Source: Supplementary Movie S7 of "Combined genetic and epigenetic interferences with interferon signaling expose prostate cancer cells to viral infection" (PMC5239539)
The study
The authors use LNCaP human prostate cancer cells and two RNA viruses to ask how epigenetic modifiers and interferon bear on viral infection.

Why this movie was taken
It is one of eight matched time-lapses, each under a different drug and/or IFNα condition. If it is S7, the cells were pre-treated for 24 h with trichostatin A (TSA, 0.1 µM, a histone deacetylase inhibitor), without IFNα, then infected with human metapneumovirus carrying a GFP cassette (hMPV-GFP, m.o.i. 0.5) and kept in TSA during imaging. Grey is phase contrast/bright-field; green is GFP made in infected cells. Single panel, 10x air objective, stated interval 10 min. The printed clock (h:min:s) runs from 00:00:00 to 24:40:00 in the frames seen. Scale bar 100 µm.

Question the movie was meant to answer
Does GFP signal appear in the culture over time, when and in how many cells, and how do the cells look meanwhile?

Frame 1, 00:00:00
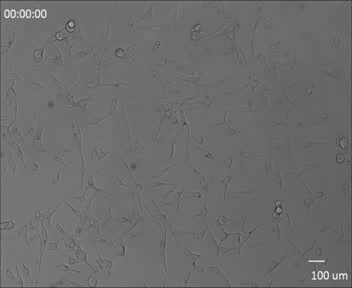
These are LNCaP cells, a human prostate cancer line that grows as attached, often spindle-shaped cells. In a competent cell, viral RNA sensing induces interferon, which signals through JAK1 and STATs to switch on antiviral genes. Other work shows that LNCaP cells are nearly blind to interferon: both JAK1 copies carry inactivating mutations, and JAK1 and many interferon-stimulated genes are also epigenetically silenced, so the cells are permissive to many viruses [PMC5797546]. hMPV fuses with the cell, and its own polymerase transcribes the negative-sense genome in the cytoplasm. GFP therefore reports viral gene expression, not mere particle binding.

If the treatment is TSA alone, blocked histone deacetylases should leave chromatin more acetylated. That could reawaken silenced antiviral genes, though it cannot repair a mutated JAK1. It could also favour the virus, because induction of interferon-stimulated genes needs deacetylase activity and TSA blunts it in other cells [PMC6575207]. The movie tests which outcome prevails.

At clock zero no cell shows detectable GFP, as expected before viral protein accumulates. Most cells are spread and bipolar or branched, with long thin processes touching neighbours across a sparse layer, so the population is adherent and largely intact after any pre-treatment. TSA may exaggerate this elongation, but LNCaP cells look similar untreated. A few round, refractile cells, single or clustered, are probably dividing, loosely attached or dying; one frame cannot separate these.

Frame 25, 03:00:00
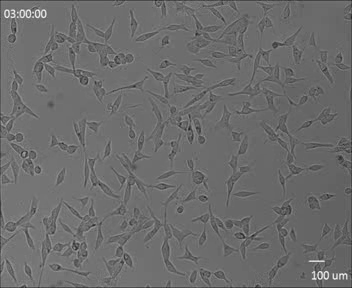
The infection, if established, is still silent: no cell shows detectable GFP at three hours. hMPV is generally slow, and entry, polymerase transcription, translation and GFP maturation must all precede a visible signal, so this says nothing yet about whether TSA helps or blocks the virus.

Meanwhile the LNCaP cells stay attached and motile, remodelling their processes and contacts. On the left side of the culture, a chain of three cells loosens from its neighbours and draws into a compact group between about 01:20 and 03:00. Smooth round cells appear there in clusters by 02:20, and a round pair further along persists from 01:20. The pair could be new daughters, but the clusters could equally be cells retracting under handling, drug or virus; without a visible cleavage I cannot tell.

The focus also sharpened, so the layer is less sparse than I first described, and the apparent crowding is not evidence of growth.

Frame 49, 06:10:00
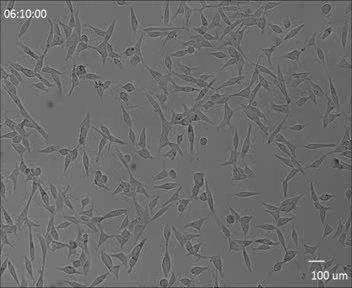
The infection is still silent at about six hours: no cell shows detectable GFP. This cannot yet distinguish TSA-induced resistance from the normal lag of a slow virus.

LNCaP cells are meanwhile dividing. In the cluster near the left edge, one large smooth sphere cleaves between 03:00 and 03:10 into two small round daughters, which flatten into spindles from about 03:50 to 04:30. That visible cleavage shows that at least this round cell was in mitosis, so drug or virus injury need not explain the cluster. Most other smooth round cells there and in the upper left also re-spread, which needs working adhesions and actin and fits recent division or temporary retraction. Some link into a long chain, and one cell in the left-edge cluster stays round.

Rounding also begins elsewhere. In the lower left, a spindle-shaped cell swells from 03:30, draws in its tail by 05:00, and is a compact body with two or three lobes by 06:10. This could be division, but overlapping cells could look similar. Nearby, a refractile round cell persists for hours, so it may be stalled or dying, without evidence of widespread death.

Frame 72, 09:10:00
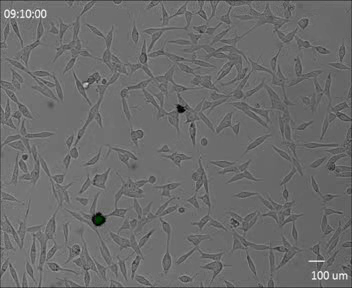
Infection now breaks its silence in one LNCaP cell: viral polymerase has made enough mRNA for GFP to become detectable. In the lower left, where several spindle cells meet, a dark patch at 06:40 grows and becomes visibly GFP-positive by about 08:10, then brightens to 09:10. The darkness is probably weak signal overlaid opaquely on the grey image, not pigment or death, so expression may start near 06:40. A second, central patch darkens from about 07:10 without clear GFP, perhaps an infection just behind.

One or two early cells among about two hundred suggests uneven starts, with differences in viral dose or host state, rather than a culture-wide switch. It is too early to judge TSA.

Surrounding cells stay spread and motile. The lobed body from the last note closes into one outline by about 07:40 and then flattens into an angular shape by 09:10. It is alive, but no two daughters separate, so completed division is now less likely than overlapping cells or a cleavage that failed. Lower right of centre, a GFP-negative round cell breaks into dark lumps by 08:40, as in blebbing and death; detectable GFP does not precede this change.

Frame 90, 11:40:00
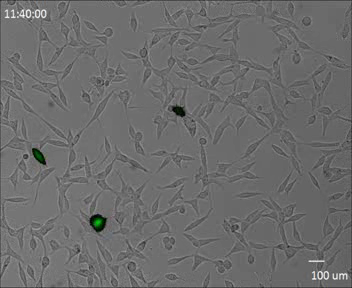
Viral gene expression now starts in two more LNCaP cells, each on its own schedule. Near the left edge, a spindle cell darkens at 09:40, shows GFP by about 10:40 and brightens through 11:40. This repeats the dark-then-GFP order of the first cell and supports reading the darkness as weak signal under the overlay. The central patch, dark since about 07:10, becomes faintly GFP-positive only by 11:10 to 11:40, so its polymerase output probably rises more slowly, perhaps from fewer incoming genomes or stronger restraint.

The first cell keeps accumulating GFP, yet its neighbours stay negative. The three positive cells are far apart, which suits separate primary infections better than spread. The left cell remains spindle-shaped, so expression does not immediately cause rounding.

Uninfected-looking cells still cycle: below centre, a long-tailed cell rounds by about 10:00, stays a smooth sphere until 11:20 and is abruptly three lobes at 11:40. A smooth sphere held for over an hour and then cut within 20 minutes fits mitosis, and three lobes suggest a multipolar division, which cancer cells are known to make occasionally [PMC2289843]; vigorous blebbing is an alternative. No frame ties this to TSA.

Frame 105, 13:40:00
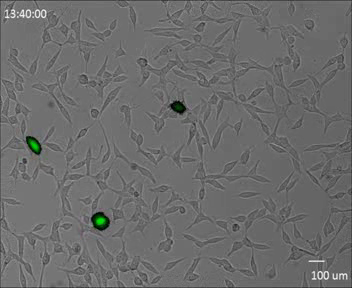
Viral gene expression now deepens within the same three LNCaP cells rather than recruiting new ones. The left-edge cell changes fastest, its GFP climbing steeply from about 12:30 to nearly match the first cell by 13:40, as expected if newly made genomes serve as extra templates for the viral polymerase. The central cell started late and remains faint, so the slower output I inferred there persists.

The left cell also migrates about half its length past its neighbours, so early expression leaves motility intact. The first cell keeps the nearly circular outline it has had since its GFP appeared. Its slight enlargement goes with roughly doubled brightness, so it is probably signal spreading in the overlay and gives no evidence of swelling or cytopathic retraction. Touching neighbours stay GFP-negative, giving no sign of local spread yet.

Among GFP-negative cells, the three-lobed cluster below centre keeps its lobes together for two hours and begins to flatten at its edges by 13:40, so the lobes survive, which favours division over death. A granular round cell lower right of centre stays round as neighbours pull away, and is probably dying. Most cells remain spread, so any TSA toxicity is mild.

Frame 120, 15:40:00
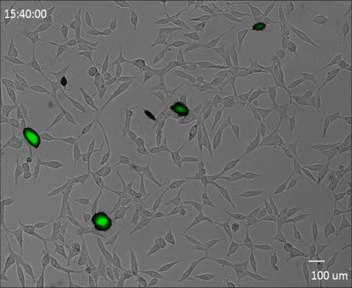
Recruitment resumes: three more LNCaP cells cross the threshold of detectable viral expression within little more than an hour, well after the first. A cell near the upper right shows dark specks from about 13:50, is clearly dark by 14:00 and shows GFP by about 15:10, much faster than the central cell's hours-long rise, so polymerase output differs between cells. A cell in the upper left, flecked by 14:40, and a spindle just left of the central cell are dark by about 15:00 but are not yet clearly GFP-positive at 15:40.

Two of the three lie far from any positive cell, which again suits late-starting primary infections. The spindle beside the central cell could reflect local spread, but that donor is recent and weak, while neighbours of the older, brighter first cell remain negative, so coincidence seems likelier.

The left-edge cell still accumulates GFP and keeps its spindle shape, whereas the first cell stays rounded without detaching. GFP-negative cells keep migrating and relinking into chains. Below centre, the lobed cluster resolves by about 15:00 into a spindle beside a larger rounded body, which strengthens the case that it divided. Neither virus nor any TSA is visibly destroying the culture.

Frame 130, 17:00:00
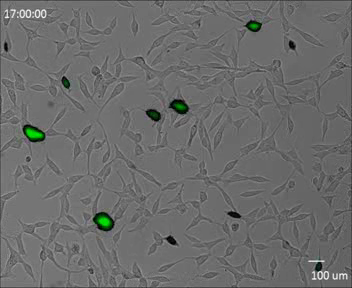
Viral gene expression is now recruiting LNCaP cells faster: five more probably begin within this 80 minutes, against six in all the hours before. Three in the lower half of the culture darken almost together around 15:50 to 16:00, followed by one near the upper left edge and one in the upper right by about 16:30. Only the lower-right corner cell hints at GFP by 17:00. The two dark cells from my last note become faintly GFP-positive by 16:20, which again supports darkness as an early stage of expression.

The new cells are scattered, while neighbours touching the brightest cells stay negative, so a wave of slow primary infections still fits best. Released virus could contribute, but contact spread looks unlikely. Any antiviral effect of TSA is evidently incomplete.

The central and upper-right cells brighten. The left-edge cell broadens toward a touching neighbour; this could be movement or early fusion, which hMPV can cause, but that neighbour remains separate. Most GFP-negative cells stay spread and mobile.

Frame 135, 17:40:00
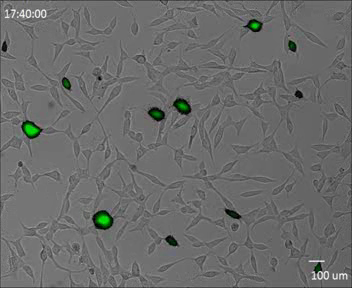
Viral gene expression now matures in the group of LNCaP cells recruited over the last two hours. The upper-right cell goes from dark to clearly GFP-positive by 17:40, about an hour after it first darkened, while two lower cells that darkened earlier are only now faintly positive. The lower-right corner cell's GFP is now distinct, and the cell near the upper left edge still lags. Polymerase output therefore varies between cells that started at similar times.

Recruitment continues: a cell right of centre shows dark specks at 17:10 and is solidly dark by 17:20, and a small spot in an upper-left cluster may be another start. Neither touches a bright cell, so scattered late primary infection still fits, though released virus is possible.

The left-edge cell pulls back into a triangular shape, tethered to its GFP-negative neighbour, which favours movement over fusion. The first cell, slightly oval at about 17:20, is almost circular again by 17:40 and stays in place; its outline fluctuates rather than shrinking steadily, so it does not yet show cytopathic retraction. GFP-negative cells keep remodelling their contacts.

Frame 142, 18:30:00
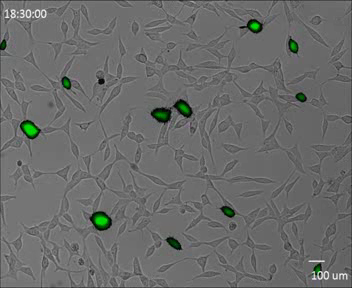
Viral gene expression deepens in cells already committed, with no clear new start. The cell right of centre goes from solidly dark to GFP-positive by about 18:00, under an hour after it darkened, and the cell near the upper left edge also becomes positive, so about twelve cells now show GFP. The spot in the upper-left cluster grows into a round dark body by 18:00, which supports another infection, but it stays GFP-negative.

The spindle beside the central cell broadens and reaches toward it from about 18:00, nearly closing the gap. Migration probably explains this; fusion is possible, but the two bright centres remain separate. The brightest upper-right cell keeps a thin process that now carries weak signal, as expected if GFP diffuses through the cytosol of a still-attached cell.

The first cell regains slight corners, so its outline goes on fluctuating without progressive retraction. GFP-negative cells keep relinking, without widespread detachment.

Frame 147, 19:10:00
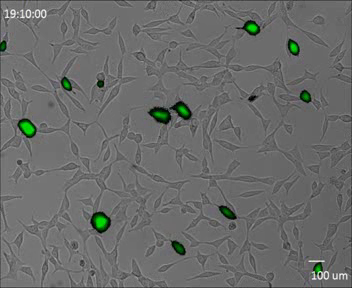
Viral gene expression starts in another LNCaP cell while a slower infection crosses the GFP threshold. The round body in the upper-left cluster, dark since about 17:40, becomes GFP-positive only by 19:10. That confirms the infection suspected there and brings the GFP-positive count to about thirteen. Its round partner, pressed against it, stays negative, so close contact has not yet passed on detectable infection. Right of centre, a small dark patch appears in a chain of cells by 19:00 and sharpens by 19:10. It is probably a new start, and it touches no positive cell, so late primary infection or released virus still fits better than contact spread.

The positive cell to its right brightens, becomes more compact and moves about half its length away, so expressing cells remain motile. The central pair stays close, but two bright centres persist without visible GFP mixing, which gives fusion no new support. GFP-negative cells keep sliding and reshaping, without widespread detachment.

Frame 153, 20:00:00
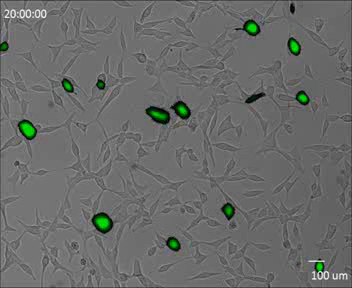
Viral gene expression starts in one more LNCaP cell and spreads through the cell body of another. At the upper right edge, a cell shows a dark spot by 19:20 and is solidly dark by 20:00. It touches none of the bright cells, so late primary infection or released virus still fits. In the chain right of centre, the small patch lengthens into a full spindle outline. GFP was probably detectable first in the thickest part of the cell, and the tapered ends followed as the protein accumulated. This confirms the suspected start, with at most a hint of GFP after an hour. About thirteen cells remain clearly positive.

The two lower positive cells lose their elongated shape: the right one shortens by 19:40 and the other becomes rounder by 19:50. Early cytopathic retraction, a pause in migration or mitotic rounding could each explain this, and a thicker cell would also look brighter. The central pair stays unfused, and GFP-negative cells remain spread.

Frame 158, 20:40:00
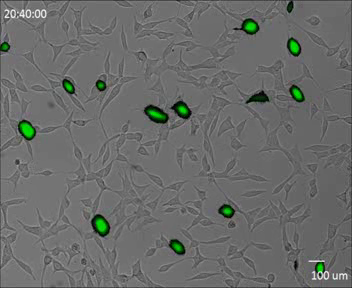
Viral gene expression crosses the GFP threshold in two lagging LNCaP cells and probably begins in another. The cell at the upper right edge, dark since about 19:20, becomes faintly positive by about 20:20 to 20:40, while the spindle right of centre, dark since 19:00, shows dim GFP through its body only by 20:40. That brings the positive count to about fifteen. In the lower right, a small dark patch appears by 20:20 within a chain of cells and persists. It lies near the corner cell without touching it, so late primary infection and released virus both remain possible.

The dim spindle spreads into a spiky triangle, so early expression leaves its adhesion and cytoskeleton working. The first cell and the lower middle cell lengthen into ovals again, which weakens my suggestion of cytopathic retraction: their rounding was at least partly reversible. The positive cell right of centre also lengthens, turns and moves. GFP-negative cells stay spread.

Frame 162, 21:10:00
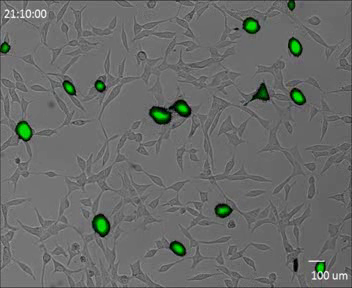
Viral gene expression consolidates in recently recruited LNCaP cells, with no clear new start. In the lower right, the patch dark since about 20:20 spreads into a solid spindle outline by 21:00 but is still GFP-negative. This repeats the cell-body-first filling seen in the triangular cell and supports a real infection there. The triangular cell and the one at the upper right edge brighten, so the positive count stays near fifteen.

The triangular cell also pulls its broad body upright while keeping a trailing tail, so its adhesion and contractility still work. In the central pair, the left cell shortens and shifts toward its partner, and a short process from the partner reaches it by 21:10. The two bright centres remain distinct, so this is contact without evidence of fusion.

The brightest upper-right cell rounds, leaving a small dark remnant of its process apparently cut off from the body. The process was probably retracted, or its link thinned below detection. GFP-negative cells stay spread.

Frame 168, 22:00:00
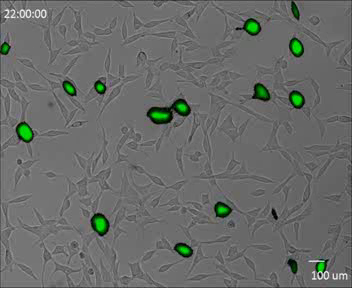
Viral gene expression takes hold in one lagging LNCaP cell and probably begins in another. The lower-right spindle, dark since about 20:20, shows weak GFP from about 21:40 and is a little brighter though still faint at 22:00, bringing the count to about sixteen. Above it, in a chain of cells, a small dark patch is evident by 21:40 and fills a short spindle outline by 22:00, still without clear GFP. It touches no positive cell, so late primary infection or released virus remains likelier than contact spread. The first cell's neighbours also stay negative, about fourteen hours after its GFP appeared.

The triangular cell brightens while drawing in its tail and, mostly after 21:50, rounding its corners; this could be rear retraction during migration or early cytopathic change. The upper-right edge cell instead lengthens into a spindle. The brightest upper-right cell's process is visibly linked to its body again, so it was not severed: the link had probably thinned below detection. GFP-negative cells stay spread.

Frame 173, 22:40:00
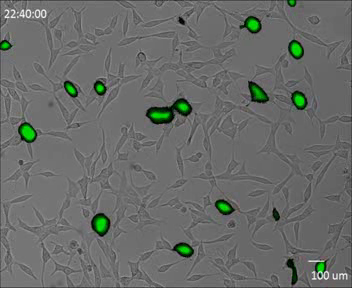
Viral gene expression crosses the GFP threshold in one more LNCaP cell and probably begins in another. The short spindle in the lower-right chain, dark at 21:40, turns faintly GFP-positive by 22:30, bringing the count to about seventeen. Near the top, a speck visible by 22:20 in a chain of GFP-negative cells becomes a solid dark body by 22:40. It touches no positive cell, so late primary infection or released virus still fits better than contact spread.

The lower-right spindle that turned positive just before 22:00 stretches to roughly twice its length, yet looks dimmer. Probably the same GFP is spread through a thinner cell; a neighbour starting expression end to end with it is an alternative.

The triangular cell sharpens into a point and briefly shows its tail again before it fades. Its corner rounding was therefore reversible, favouring migration over the cytopathic change I suggested. GFP-negative cells stay spread.

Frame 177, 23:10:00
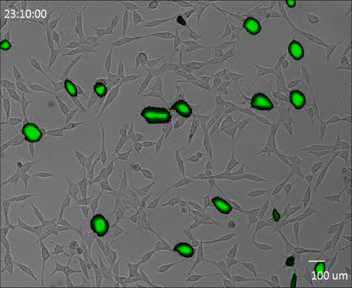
An infected LNCaP cell, or a touching pair, now draws out into two weakly expressing bodies joined by a thin strand. The stretched lower-right spindle, already narrowed at its middle at 22:40, is by 23:00 a compact upper body and a tapered lower one, with a fine thread, faintly tinted at first, still running between them. The thread means the bodies have not visibly parted. One cell pulling into two lobes, daughters still joined after division, or two neighbours that touch end to end would all look like this. I saw no mitotic rounding, which weighs against division, and the lower body lies where a GFP-negative process had been, so a neighbour switching on expression, or receiving GFP, is possible. The count stays at seventeen or eighteen.

In the central pair, the left cell lengthens away from its partner and the gap reopens, which argues against fusion. The triangular cell swings its long axis sideways and broadens, so its contractility persists at high GFP. The brightest upper-right cell loses its visible process.

The new cell near the top stays dark without clear GFP, and no new start is evident. GFP-negative cells stay spread.

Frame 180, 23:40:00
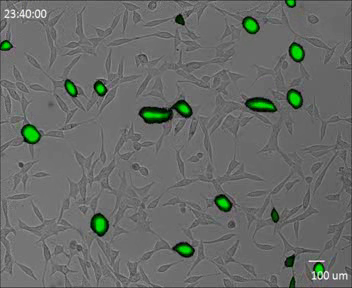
Viral gene expression crosses the GFP threshold in the LNCaP cell near the top. Solidly dark at 22:40, it hints at signal by about 23:20 and is faintly positive by 23:40, roughly an hour later, confirming the suspected start. The positive count reaches eighteen or nineteen, with no clear new start.

Cells already full of GFP still reshape. The triangular cell flattens steadily into a long horizontal spindle, so high expression still has not disabled its cytoskeleton. The right-hand lower positive cell instead shortens into a compact oval, mostly just before 23:40. Because its earlier rounding reversed, tail retraction or a migratory pause is likelier than the onset of cytopathic death.

In the central pair, the gap that reopened by 23:10 closes again as a short process joins the cells, but the two bright centres stay distinct, as in renewed contact without GFP mixing. The two lower-right bodies stay linked by a thin strand while the upper one brightens a little, leaving their origin unresolved. GFP-negative cells stay spread.

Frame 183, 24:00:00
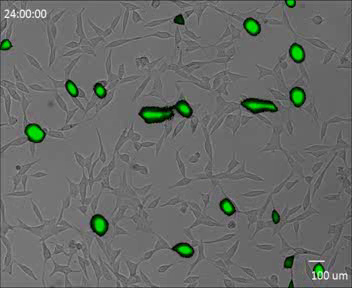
Viral gene expression continues without recruiting a detectable new LNCaP cell: the count stays at eighteen or nineteen, and the newest positive cell, near the top, remains faint about an hour and a half after it first darkened. Such an early phase is expected while polymerase output is still low.

Infected cells keep moving. The right-hand lower positive cell, which had just contracted, slides away from the chain above it, mostly after 23:50, leaving a thin strand that still reaches the chain at 24:00. Shortening followed by displacement supports rear retraction during migration over dying. The once-triangular cell stretches further and narrows at both ends, so high GFP still coexists with working adhesion and contractility.

The central pair stays joined by its short bridge, but two separate bright centres persist, so fusion gains no support. Neighbours touching bright cells remain GFP-negative and spread, showing neither detectable contact spread nor general drug toxicity.

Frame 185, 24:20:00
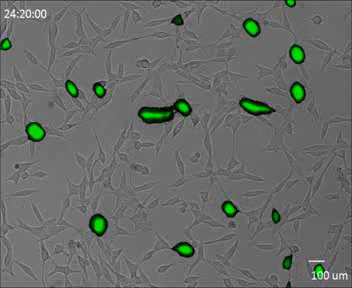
Infected LNCaP cells keep moving and reshaping while viral gene expression recruits no detectable new cell, so the count stays at eighteen or nineteen. The right-hand lower positive cell slides further from the chain above, its thin strand still attached, which suits migration with a trailing tether better than dying. The once-triangular cell tilts and draws one end into a point, while the positive cell to its right lengthens again; both are full of GFP, yet their adhesion and contractility still work.

In the lower right, the upper of the two bodies narrows and its GFP clearly rises, so viral output there is still climbing, and the fine strand to the lower body persists. Just above it, a GFP-negative spindle shortens abruptly into a compact body, by retraction or early rounding.

Below the once-triangular cell, a fine process still links two GFP-negative cells across a wide gap, as it has since at least 22:40, so such tethers between cells can be stable for hours.

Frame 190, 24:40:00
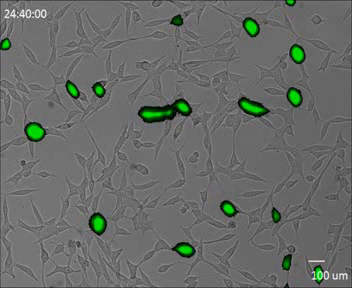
Viral gene expression ends the movie without another detectable recruit: about nineteen of roughly two hundred LNCaP cells are GFP-positive, and the one near the top is still faint. At m.o.i. 0.5, random delivery would put at least one infectious unit into roughly 40% of cells. The smaller positive fraction therefore suggests inefficient or slow infection, or host restriction, though titres measured in another cell line may not carry over, because hMPV infectivity varies between lines [PMC6478314]. The series' untreated movie, as numbered by file order, also shows its first GFP near 08:20 but has about 40 positive cells by this time, which would fit fewer successful infections under TSA rather than a later start. With one field each, and about 90 positive cells in the IFNα-only movie, field-to-field or batch variation could be as large.

Infected cells still move. The once-triangular cell tilts further, and the positive cell to its right shifts toward it. In the central pair, the left cell's GFP extends further along the contact, but a dark boundary still separates the bright centres, so close contact remains likelier than fusion.

In the lower right, the GFP-negative cell that was shortening becomes distinctly round, supporting early mitosis or retraction. Most negative cells remain spread, with no general cytopathic effect or severe drug toxicity visible.

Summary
HMPV fuses with an LNCaP cell and its polymerase transcribes the viral genome in the cytoplasm, so GFP reports viral gene expression. LNCaP cells barely respond to interferon, because JAK1 is both mutated and silenced [PMC5797546]; TSA, if used here, might alter antiviral gene expression either way.

No GFP was detectable through 06:10. The first cell became positive by about 08:10, and two distant cells followed by 11:40. These three were still the only positive cells at 13:40. Recruitment resumed at about 13:50 to 14:00, when the next cell darkened, and quickened from about 15:50, reaching about 13 positive cells by 19:10, 17 by 22:40 and 18 or 19 by 24:40. Cells usually appeared dark, probably from weak signal under the overlay, before becoming clearly positive.

New positives were scattered, which suits slow primary infections better than contact spread, although released virus is possible. Infected cells kept moving and reshaping, and several rounded reversibly. Most negative cells stayed spread. Some divided: one sphere near the left edge cleaved in two at about 03:10, and one below centre became three lobes at 11:40. I saw no widespread detachment.

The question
GFP does appear, late and in few cells: none at 00:00 or 06:10, one by about 08:10, three at 13:40, about 13 at 19:10 and 18 or 19 at 24:40, out of roughly two hundred. Most cells remain attached and spread throughout, and GFP-positive cells persist without obvious lysis.

The movie therefore answers its descriptive question clearly, as 13:40, 19:10 and 24:40 show. It only partly serves the wider study. Beside the other movies, numbered by file order, GFP starts at about the same time as in untreated cells (near 08:20) but reaches about half as many (19 against about 40); the TSA plus IFNα movie reaches a similar low number, at least 16. That hints that TSA lowers infection without blocking it. One field each cannot prove it, because the IFNα-only movie shows about 90 positive cells, so variation between fields or batches may be large. The treatment is also inferred, and GFP misses infections below detection.

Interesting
1. Infections start and rise unevenly. The central cell took about four hours from dark to faintly positive, whereas others took about one. Genome dose, cell-cycle state or residual antiviral defence could differ. The variation is clear, its cause unknown. Raw fluorescence tracking at several doses, followed by single-cell RNA measurement, would test this.

2. Neighbours of the first cell stay negative for about 16 hours after its GFP appears. Progeny may be few, late or poorly infectious; trypsin is generally used to activate the hMPV fusion protein [PMC6478314]. In this group's later work trypsin was present only for the first six hours, before the medium was replaced [PMC5797546]; if that was done here, second-round infection would be limited. hMPV can also pass directly between cells through extensions in airway cells [PMC5040343], so the thin threads seen here are worth watching. I am fairly confident about the lack of detectable spread, but not its cause. A neutralising antibody after entry, or viral staining of neighbours, would separate spread from late primary infection.

3. Strong GFP coexists with movement and reversible rounding, suggesting that infection is initially tolerated, in line with the mild cell killing reported for this virus in LNCaP cells [PMC5797546]. I am confident about the shape changes, less so about tolerance beyond 24 hours. Longer imaging with death and nuclear markers would test survival, and would show whether the two lower-right bodies, still joined by a thin strand at the end, are one cell, daughters or neighbours.

